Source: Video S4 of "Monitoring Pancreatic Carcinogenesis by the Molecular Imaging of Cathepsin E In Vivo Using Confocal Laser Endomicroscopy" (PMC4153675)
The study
The authors place a particle of the carcinogen DMBA in the tail of the pancreas of male SD rats and image the living tissue at intervals with a probe activated by the protease cathepsin E (CTSE).

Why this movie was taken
It is one of a series made at day 0, 30, 60, 90, 120 and 150 after DMBA placement; by its caption and file number this is day 90. A fluorescein-labelled probe (probe B), quenched until CTSE cuts its peptide, was injected intravenously 72 h earlier. A handheld confocal endomicroscope (Cellvizio; excitation 488 nm, detection 505-585 nm) was put through a small abdominal incision into the anaesthetised rat to scan the lesion surface and inside it. The single oval is the imaging field. Fluorescence is in false colour, apparently dark blue for low and cyan to yellow for high (no colour key given). The printed clock runs from 0 to 3.99 s. Scale bar 20 µm. The probe is handheld, so the view may shift.

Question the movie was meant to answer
How much probe fluorescence is there at this stage, and how is it distributed across the field?

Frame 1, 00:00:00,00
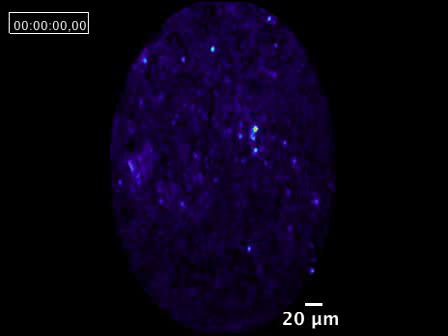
This is living rat pancreas, 90 days after DMBA was placed in its tail. Exocrine pancreas is normally mostly acini, clusters of enzyme-secreting cells that drain into small ducts, with capillaries and sparse stroma between them. DMBA drives the epithelium through pancreatitis and intraepithelial neoplasia to carcinoma; in a related series of the same model, all 14 rats examined at three months had cancer (PMC3871567), though no histology is shown here. Cathepsin E is an endosomal aspartic protease, weak in non-cancerous human pancreas and higher in pancreatic cancer (PMC12650638), but its main normal source is immune cells such as macrophages and dendritic cells (PMC3855462). Probe B stays quenched until the enzyme cuts it, so the fluorescence should report where active protease has met probe, accumulated over 72 hours.

At this moment activation is low and patchy. Most of the roughly 250 by 380 µm field gives only a faint signal, part of which is probably instrument texture, while about twenty foci stand out, the strongest in a small cluster, with a dimmer streaked patch elsewhere. The clear foci are only about 4–5 µm across, smaller than a typical acinar cell, so they are probably vesicle-rich parts of scattered cells, or small immune cells. Autofluorescent granules such as lipofuscin could look similar, and without a structural stain neither ducts nor neoplastic cells can be identified.

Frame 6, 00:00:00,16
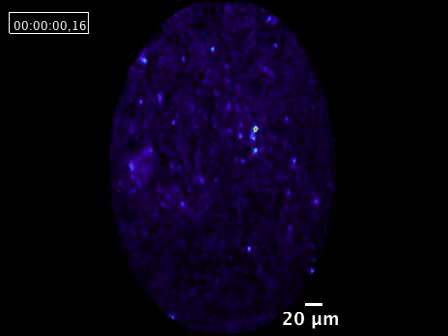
The pattern of activated probe B is essentially unchanged over this sixth of a second, as expected for signal built up over 72 hours. Fresh cathepsin E cleavage should add almost nothing visible in so short a time. The strongest cluster and the main isolated foci keep their positions, and the field stays mostly dim.

The weaker signal does shift: two or three faint foci sharpen, several others fade, and the streaked patch becomes more diffuse, with its elongated streak shrinking to a compact spot. Breathing, pulse or hand pressure probably brings slightly different cells into the thin optical section. Blood or immune cells passing through capillaries could also make weak foci come and go, but none can be followed along a path.

The fixed foci fit cells held in tissue, yet they could also be bright fibres or material on the probe tip. Whether they move along with the tissue will help decide, so my earlier cellular reading is provisional.

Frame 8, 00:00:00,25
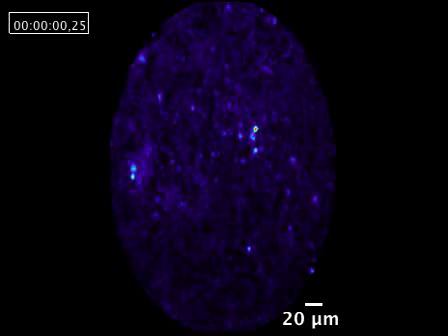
The tissue appears to be moving under the probe, probably with breathing, pulse or hand pressure, bringing different probe-labelled cells into the optical section. In 0.09 s, part of the weak patch brightens into two compact foci about 10 µm apart, each roughly 5–7 µm across. That is far too fast for cathepsin E synthesis or noticeable new cleavage, so these are more likely cells or vesicle clusters that had already accumulated activated probe. Leukocytes arriving in a capillary are possible, but no path is visible.

Several isolated foci vanish, and a few near the field edges shift by a few micrometres, while the strongest cluster and some other foci hold both position and shape. That contrast weakens my earlier reading of the fixed foci as cells held in tissue: the brightest may instead be bright fibres or material stuck to the tip. The changing foci are now the better candidates for tissue signal, and activation at day 90 still looks sparse and focal.

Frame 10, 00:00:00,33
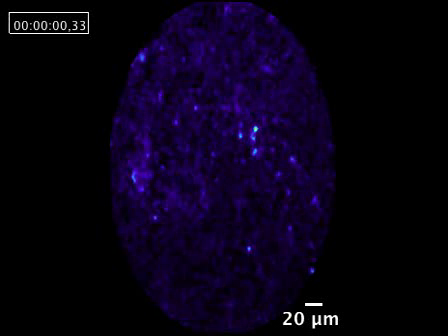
The tissue is probably still tilting or shifting under the probe, so the optical section cuts the same probe-labelled region differently. Within 0.08 s the pair of foci that had just appeared in the weak patch is replaced by one dimmer, curved streak about 12 µm long, with faint signal beside it. That could be the edge of a cell or a string of labelled vesicles, or cells moving through a capillary. One isolated focus appears about 3–4 µm from its earlier position, and several faint ones come or go.

In the strongest cluster the gains and losses run in opposite directions: its brightest focus begins to dim and a lower member elongates, while the focus lying to the side of the chain brightens clearly without moving. Bleaching or probe loss cannot brighten one member, and inert material on the tip should not change at all, so this cluster is better read as tissue signal. Fixed tip material still fits the isolated foci that are unchanged. None of this indicates a change in cathepsin E activity, which could not build signal so fast, and activated probe remains sparse.

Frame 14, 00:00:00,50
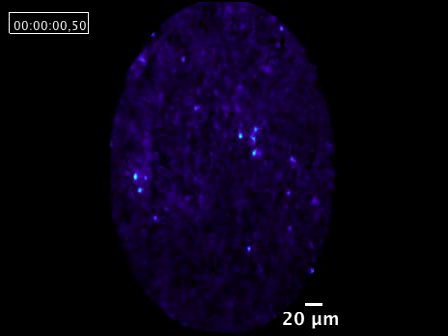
The labelled structures probably moved slightly in depth relative to the thin optical section, with no change in cathepsin E activity. By 0.42 s the curved streak resolves into two compact foci about 17 µm apart, with a weak third beside them, and the upper one brightens further by 0.50 s. Only this upper focus lies within about 4 µm of a member of the earlier pair; its partner is new, and the other earlier focus has not come back. The patch is therefore not simply returning to its former state. Labelled cells or vesicle clusters held at different depths would do this, while cells carried in a capillary remain possible. Pulse or breathing could drive it, but no rhythm is established.

In the strongest cluster the brightest focus dims stepwise, while its lateral neighbour keeps brightening in place until it outshines it, and the lower one gains a faint flank. Such opposite changes argue against overall bleaching and against inert tip material there, though uneven fibre response remains possible. Since most foci barely move sideways, depth change or tilt explains more than sliding. Activated probe remains sparse and focal.

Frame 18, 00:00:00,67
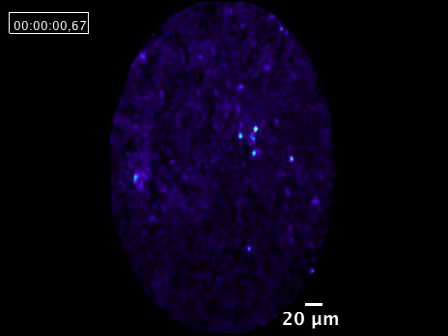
The tissue probably tilts or shifts slightly in depth again, in one quick step: the labelled structures hold almost steady until about 0.59 s, then change within 0.08 s. In the weak patch, the two compact foci give way to a single dimmer streak with diffuse signal around it, much like the blurred state at 0.33 s. This resemblance to an earlier state supports structures held in tissue. Blood-borne cells are not excluded, since capillary flow could carry one tens of micrometres between images.

At the same moment the cluster's upper focus brightens sharply, regaining most of what it had lost, and a focus about 50 µm away becomes brighter and more compact, while several isolated foci elsewhere fade. Gains and losses together fit tilt better than bleaching or a burst of cathepsin E cleavage. The cluster's lateral focus, less than 20 µm from the brightening one, does not respond this time, although it had brightened while the upper one dimmed; the two probably lie at different depths. Activated probe remains sparse, and the brightness of any single focus is a poor measure of enzyme activity.

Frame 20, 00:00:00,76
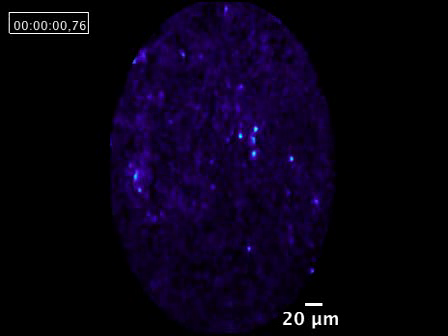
The tissue probably rocks back through the optical section, returning some of the same probe-labelled structures to focus within 0.09 s. In the weak patch the blurred streak again gives two foci about 17 µm apart, in the places they held at 0.50 s. The weak third spot beside them does not return; a different faint one lies on the far side of the upper focus. Recurrence of the pair is hard to explain by leukocytes passing in blood, and favours labelled cells or vesicle clusters held in place. The patch was sharp from 0.42 to 0.59 s and blurred at 0.33 and 0.67 s, which is too few repeats to show a rhythm, so neither heartbeat nor breathing can be named as the driver.

The cluster's upper focus dims slightly as the structure just below it brightens and lengthens, while faint foci appear and vanish elsewhere. A few isolated foci toward the emptier end of the field stay fixed, and these could still be fibre or tip artefact. Genuine cathepsin E activation at day 90 may therefore be a little sparser than the bright foci suggest.

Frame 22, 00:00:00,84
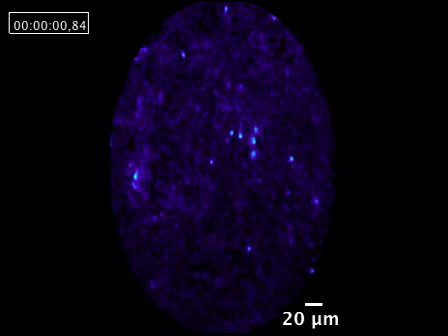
The probe-labelled structures probably shift in depth again, but not as one rigid sheet. In the weak patch, the upper focus brightens in place while its lower partner disappears and a short, dim streak appears just beneath the upper one, about 7–8 µm away from where the partner lay. A crawling cell covers only micrometres per minute, so this is either a different labelled structure coming into focus or something carried in blood. Because only half the pair changed, simple rocking in place cannot be the whole account.

In the cluster, a compact new focus appears about 11 µm beside the lateral one. The upper focus dims sharply as the one below it brightens and becomes more compact, and another small focus appears on its own about 50 µm from the cluster. Local tilt or a passing leukocyte could produce the new foci; cathepsin E cleavage could not build them in under 0.1 s. Several isolated foci remain fixed, so the artefact concern stands for those, and activated probe remains sparse.

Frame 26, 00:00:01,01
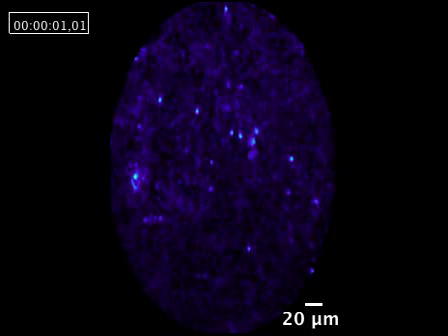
The tissue probably drifts sideways by a few micrometres while its labelled structures also shift in depth, more in some places than others. Two faint signals about 45 µm apart creep about 2–3 µm in the same direction between 0.84 and 1.01 s, then both brighten into compact foci in the last 0.08 s. The cluster's middle focus shifts slightly the same way. Such shared movement points to structures held in one piece of tissue coming into focus together; new cathepsin E cleavage is too slow to explain it.

In the cluster, the lowest focus spreads into a broader, dimmer blob over two steps, as a cell or vesicle group leaving focus would, while its neighbours stay bright. The focus that appeared beside the lateral one has stayed put for about 0.17 s, making a leukocyte in flowing blood less likely, though an adherent one remains possible. In the weak patch, the upper focus holds and the streak beneath opens into a narrow V, perhaps the edge of a cell or vesicle. Activated probe remains sparse.

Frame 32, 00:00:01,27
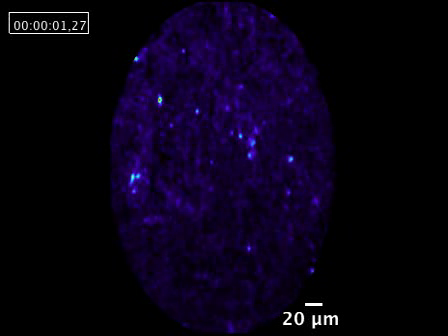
The labelled structures probably keep shifting in depth, each crossing the optical section differently. One isolated focus, about 5–6 µm across, brightens in three steps without moving and becomes the strongest signal in the field. A second, at the field edge about 55 µm from it, brightens in place over the same three steps. Each is probably a vesicle-rich spot or small cell, already loaded with activated probe, coming fully into focus; cathepsin E is unlikely to release that much in 0.26 s. The first focus's partner 45 µm away instead drops sharply within 0.09 s and then recovers, so neighbouring structures do not share one depth.

In the weak patch, the narrow V gives way within 0.09 s to a hooked group, then two close foci with a fainter one about 16 µm below. In the cluster, the lowest blob becomes compact again, while the upper focus and the recent arrival beside the lateral one fade in place. That favours defocus over a cell flowing away. Activated probe remains sparse and focal.

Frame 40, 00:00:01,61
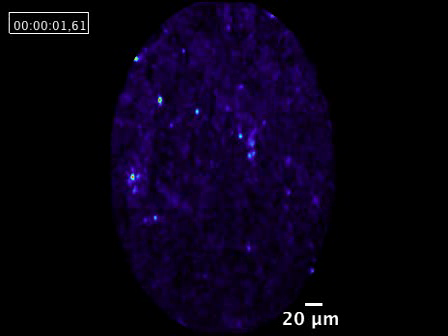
The probe-labelled structures in the former weak patch probably come closer to the focal plane while others leave it, with no sign of new cathepsin E activity. Over three steps between 1.27 and 1.52 s, the upper focus brightens without moving while its downward tail and lateral neighbour fade, leaving one compact spot as bright as any in the field. Its fixed position argues against a leukocyte carried in blood and fits a vesicle-rich spot in a resident or adherent cell. My description of this patch as weakly activated was probably wrong, because its signal depends on depth.

Meanwhile, an isolated focus about 50 µm from the cluster fades almost completely, and the cluster's lowest focus resolves into two about 5 µm apart, perhaps separate vesicle groups. In the last step a small focus emerges from a faint streak about 50 µm below the patch, exactly where one was seen from 0.33 to 0.50 s. A return to the same spot after more than a second is strong evidence for a structure held in tissue. The strongest isolated focus and the one at the field edge stay bright. Activated probe is still sparse.

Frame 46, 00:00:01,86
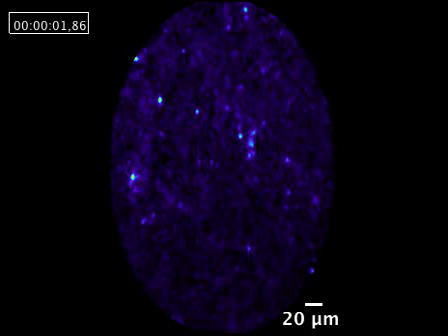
The labelled structures in the cluster are probably tilting through the focal plane rather than changing their cathepsin E activity. From 1.69 to 1.86 s its middle focus strengthens and a small focus sharpens about 14 µm above it, out of what had been a diffuse tail, while the lower pair dims. A line of vesicle groups or small cells tilted against the optical section would trade brightness like this, though a duct or vessel cannot be recognised.

The focus that had just emerged below the former weak patch fades within 0.08 s, leaving two faint spots about 13 µm apart. Another appears by 1.78 s at the field edge and stays. Slight defocus or cells passing in blood could explain the second.

In the last step, the patch's bright focus and the strongest isolated focus both dim without moving. The cluster's middle and uppermost foci are brightening at the same time and the dim background does not fall, so general bleaching is unlikely; the two are probably starting to leave focus. Activated probe remains sparse.

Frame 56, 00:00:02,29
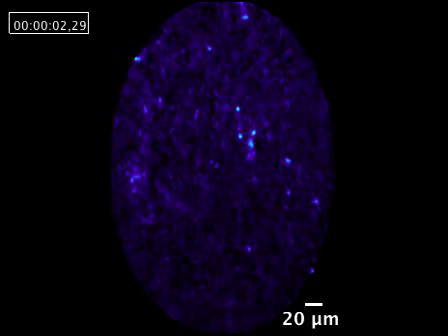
The probe-labelled structures probably leave the optical section one after another, each at its own moment, while cathepsin E activity need not change. In the former weak patch, the bright focus breaks up within 0.08 s, by 2.03 s, into a dim streak in diffuse signal. The strongest isolated focus stays clear until 2.20 s, then drops to a faint remnant in the same place by 2.29 s. Its partner about 45 µm away fades more gradually to a streak. These separate, mostly abrupt losses do not suggest a shared cause and argue against bleaching, which should be gradual. They also make fixed tip material unlikely at the strongest focus.

Meanwhile the cluster's uppermost focus brightens by 2.03 s and persists, its lateral focus stays bright in place, and a faint spot about 32 µm above the lateral one sharpens abruptly in the last step. Another focus reappears by 2.20 s about 3 µm from where a bright one was lost after 0.16 s, as a structure held in tissue would. Local tilt of loaded cells or vesicle groups fits best, though cells in blood remain possible. Activated probe is still sparse, and no single moment shows every labelled site.

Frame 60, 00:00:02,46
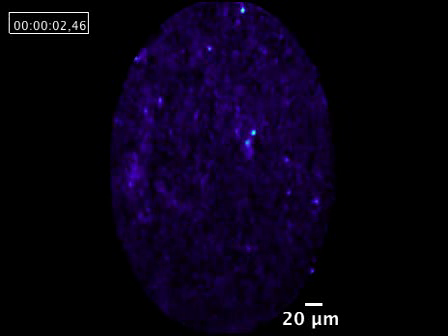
The tissue probably slides and tilts under the probe, and several labelled structures swing out of the optical section, most of them in one 0.09 s step. The spot that had just sharpened above the cluster's lateral focus brightens to its peak by 2.37 s, then drops to a faint streak by 2.46 s. The lateral focus dims first and becomes a smear at the same step. Having earlier brightened and now faded, it behaves like signal from tissue, probably a vesicle-rich spot or small cell.

The cluster's uppermost focus meanwhile holds its place and brightness, so bleaching cannot explain the losses. The middle one narrows and lies about 4–5 µm to the side, and the dim tissue texture around the cluster moves about 1 µm the same way. The weak patch blurs, and a compact focus appears at the field edge about 8 µm from one that had faded. Uneven tissue movement fits best, though blood-borne cells remain possible for the brief foci. An isolated focus toward the emptier end, slowly fading since the start without moving, loses half its remaining brightness here; its steady decline may be bleaching or a slow change of focus. Activated probe B remains sparse.

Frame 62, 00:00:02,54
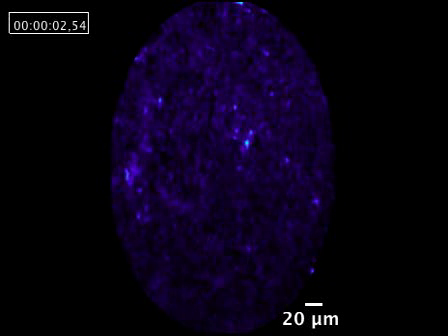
The tissue probably settles in a slightly displaced position, with some of its labelled structures near focus again, within one 0.08 s step. The focus above the lateral one reappears about 2–3 µm from its earlier place, where its streak had been, though dimmer. This return favours a loaded cell or vesicle group held in tissue over a passing leukocyte. At the lateral site the smear resolves into two faint spots about 8 µm apart, each 5–8 µm from where the lateral focus had lain. One may be that focus, moved and dimmed, but its identity is not certain.

The cluster's uppermost focus meanwhile dims sharply and lies about 2–3 µm to the side, in the direction the middle one had already moved. The middle one keeps its new place and becomes the brightest in the cluster. A shared small slide with tilt explains this better than bleaching or new cathepsin E cleavage. In the weak patch, a short streak sharpens from the blur. The focus at the field edge is replaced by one about 8 µm away, either tissue shifting locally or a different structure. Two isolated foci elsewhere vanish, a few others remain fixed, and activated probe stays sparse.

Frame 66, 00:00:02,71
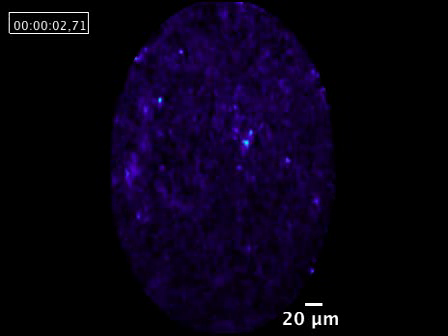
Several labelled structures probably return to the focal plane at places they held before, while others fade. An isolated focus brightens in place by 2.63 s and holds; it lies where the strongest isolated focus stood until 2.20 s, so a loaded vesicle-rich spot has most likely come back into focus. A compact focus also appears at 2.63 s exactly where a bright one was seen at the start of the movie, and is gone by 2.71 s. As it vanishes, another lights up about 35 µm to its side, at a site already occupied from 1.27 to 1.78 s.

Taken alone, that pair could look like one cell travelling in a capillary at about 0.4 mm/s. Because both sites had foci earlier, two structures held in tissue and crossing focus in turn are the better reading.

In the cluster, the middle focus stays bright. Of the faint spots near the lateral site, one persists and the other is lost, while the focus above them fades by 2.71 s, so its return was brief. The weak patch's streak dims. Activated probe remains sparse, without evidence of new cathepsin E cleavage.

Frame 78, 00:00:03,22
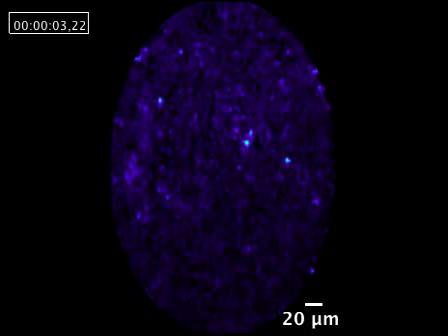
The tissue probably settles into a steadier position, with one more labelled structure back in focus. An isolated focus about 51 µm from the cluster's middle one, faintly visible at the same place from 1.78 to 2.37 s, brightens in place over two steps (2.71 to 2.88 s) to rival the cluster, then holds for a third of a second. A vesicle-rich spot or small cell that already held activated probe would do this on returning to focus. New cathepsin E cleavage would build signal slowly, not stop after 0.17 s. The focus had earlier lain a few micrometres away and faded almost completely, so fixed tip material is unlikely.

The cluster's middle and uppermost foci stay in place and bright, but its lateral focus does not recover. A focus at the field edge brightens from 2.80 s and fades by 3.14 s without travelling, probably from local depth change. The former strongest isolated focus stays clear, and the weak patch stays diffuse. Activated probe is still sparse and focal.

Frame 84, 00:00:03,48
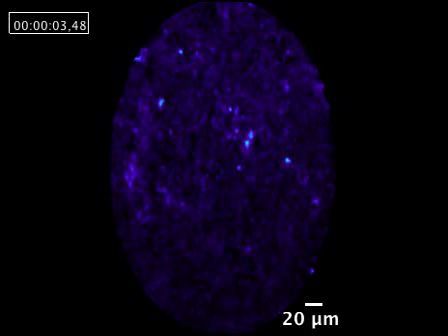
The tissue probably tilts or slides through the optical section again, so the steadier position I described was only a pause. Most labelled structures hold until 3.39 s, then several change within 0.09 s. The cluster's middle focus dims and elongates while the one just above it brightens. Two small foci about 7 µm apart sharpen roughly 40 µm from the middle one, the brighter about 6 µm from where the focus above the lateral one was lost by 2.71 s. One of them may be that structure displaced, but the match is not exact enough to call a return.

At the same step, one isolated focus brightens in place, at a site seen several times before, and another lengthens and shifts about 3 µm, which makes tip material less likely for the second. Such joint changes are too fast for new cathepsin E cleavage. The focus about 50 µm from the cluster's middle one does not respond, so it may lie at another depth.

A faint focus about 45 µm from the cluster, visible at 3.31 and 3.39 s, fades, probably by slight defocus. The weak patch stays diffuse, and activated probe remains sparse.

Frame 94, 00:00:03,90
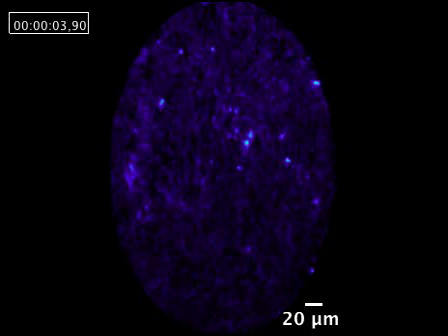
The tissue probably keeps rocking unevenly through the optical section, bringing labelled structures into and out of focus with no sign of new cathepsin E cleavage. About 43 µm from the cluster's middle focus, a compact focus appears by 3.65 s on the site of the faint one seen at 3.39 s, dims from 3.73 s and ends as a faint, stretched remnant shifted about 3 µm. So small a shift favours a loaded vesicle-rich spot or small cell going out of focus over a leukocyte in flowing blood. Near the field edge, a diffuse blob gives way by 3.73 s to two small foci about 12 µm apart. One then vanishes while the other brightens where it lies, as a structure coming into focus would.

At 3.56 s an edge focus that had been visible since about 1 s disappears, while one reappears at a site that was bright at the start of the movie and grows clearer by 3.73 s. The cluster's brightest foci and the isolated one 50 µm away hold, the elongated isolated focus keeps its new position, and the weak patch brightens briefly. Nearly four seconds of imaging thus show sparse, focal activated probe at day 90, in cells that cannot be identified here.

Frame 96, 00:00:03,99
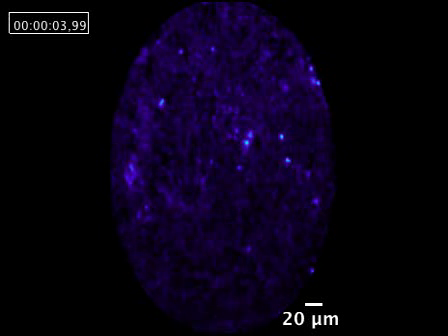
The probe-labelled tissue probably rocks through the optical section once more, bringing a lost structure back into focus within 0.09 s. The focus about 40 µm from the cluster's middle one, just reduced to a stretched remnant, becomes compact and bright again in the same place. This return strengthens the case for a vesicle-rich spot or small cell held in tissue over a leukocyte in flowing blood, and it is too quick for new cathepsin E cleavage.

At the field edge, the bright focus gives way to two dimmer spots about 6 µm apart, and another appears about 17 µm away, perhaps neighbouring vesicle groups or cells. A faint pair above the cluster nearly vanishes, while the cluster's brightest foci hold, so the movement is again uneven.

The movie ends with activated probe B sparse and focal at day 90, over a dim background. The foci cannot be assigned to neoplastic, immune or other cells, and autofluorescence is not excluded.

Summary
Cathepsin E in endosomal compartments cuts the quenched probe B, and the freed fluorescein should mark where active protease met probe during the preceding 72 hours. Four seconds is too short to see that chemistry, so the movie mostly shows loaded structures entering and leaving a thin optical section. Activated probe forms small foci, mostly 4–6 µm across, over a dim background that stays level from 0 to 3.99 s. The central cluster persists but changes its brightest member. The peripheral patch repeatedly blurs and sharpens, and holds one of the brightest foci at 1.61 s, then stays mostly diffuse after 2.03 s. Isolated foci, including one at the field edge, peak around 1.27–1.61 s; many are lost by 2.29–2.54 s as the tissue slides and tilts; others brighten by 2.88 s and at 3.99 s. Several sites go dark and light up again in the same place, some after more than a second. With simultaneous gains and losses, this favours uneven tissue movement over bleaching, new cleavage or cells travelling in blood. Very few foci never move, and these may be material on the tip.

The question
The movie answers partly. At day 90, fluorescence is low across most of the field and concentrated in roughly 11–23 discernible foci per image (median 19), with one cluster and one diffuse patch; no continuous bright gland or duct appears. The frames at 0, 0.67, 1.61 and 3.99 s show this sparse pattern, and that at 2.54 s shows how dim the same field looks when structures lose focus. No single frame is a reliable count. Counted the same way, the normal pancreas recording of this series has 2–3 foci, day 30 about 3, day 60 about 11, day 120 about 16 and day 150 about 41. The day-90 field therefore lies well above normal and below day 150. This is one field per stage with unknown display scaling, and without an inhibitor, so the order is suggestive only. The signal cannot be assigned to neoplastic or immune cells.

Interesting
First, the foci are smaller than typical acinar cells. They may be endosome-rich spots in epithelium, or small immune cells: cathepsin E is expressed mainly in immune cells such as macrophages and dendritic cells (PMC3855462), and it is also raised in human pancreatic cancer (PMC12650638). Endomicroscopes with a similar field resolve about 1 µm (PMC12708787), so the size is probably real if this probe is comparable. Confidence in the size is moderate, in identity low; co-staining the imaged site for cathepsin E, cytokeratin 19, CD68 and an endosomal marker would test this.

Second, the diffuse patch recurs within about the same 40 µm region. It could be a small duct, a cell group or retained debris. Its persistence is fairly certain, its nature is not; depth stacks with a vascular or nuclear dye, then matched histology, would help.

Third, the cluster drifts about 8–10 µm over the movie, partly in one slide near 2.4 s, while two isolated foci at the sparser end of the field stay fixed. One of these fades slowly to a faint remnant by 2.46 s; the other keeps its place and most of its brightness throughout. Neither appears at that place in the other stages, so they are not permanent fibre defects, but debris on the tip or immobile tissue would fit. The faint background texture at this end also hardly changes and partly recurs in recordings of other stages, so some of it is probably instrumental and that end may be nearly empty of activated probe. Confidence is moderate; imaging with the probe lifted, then repositioned or rotated, would test it.

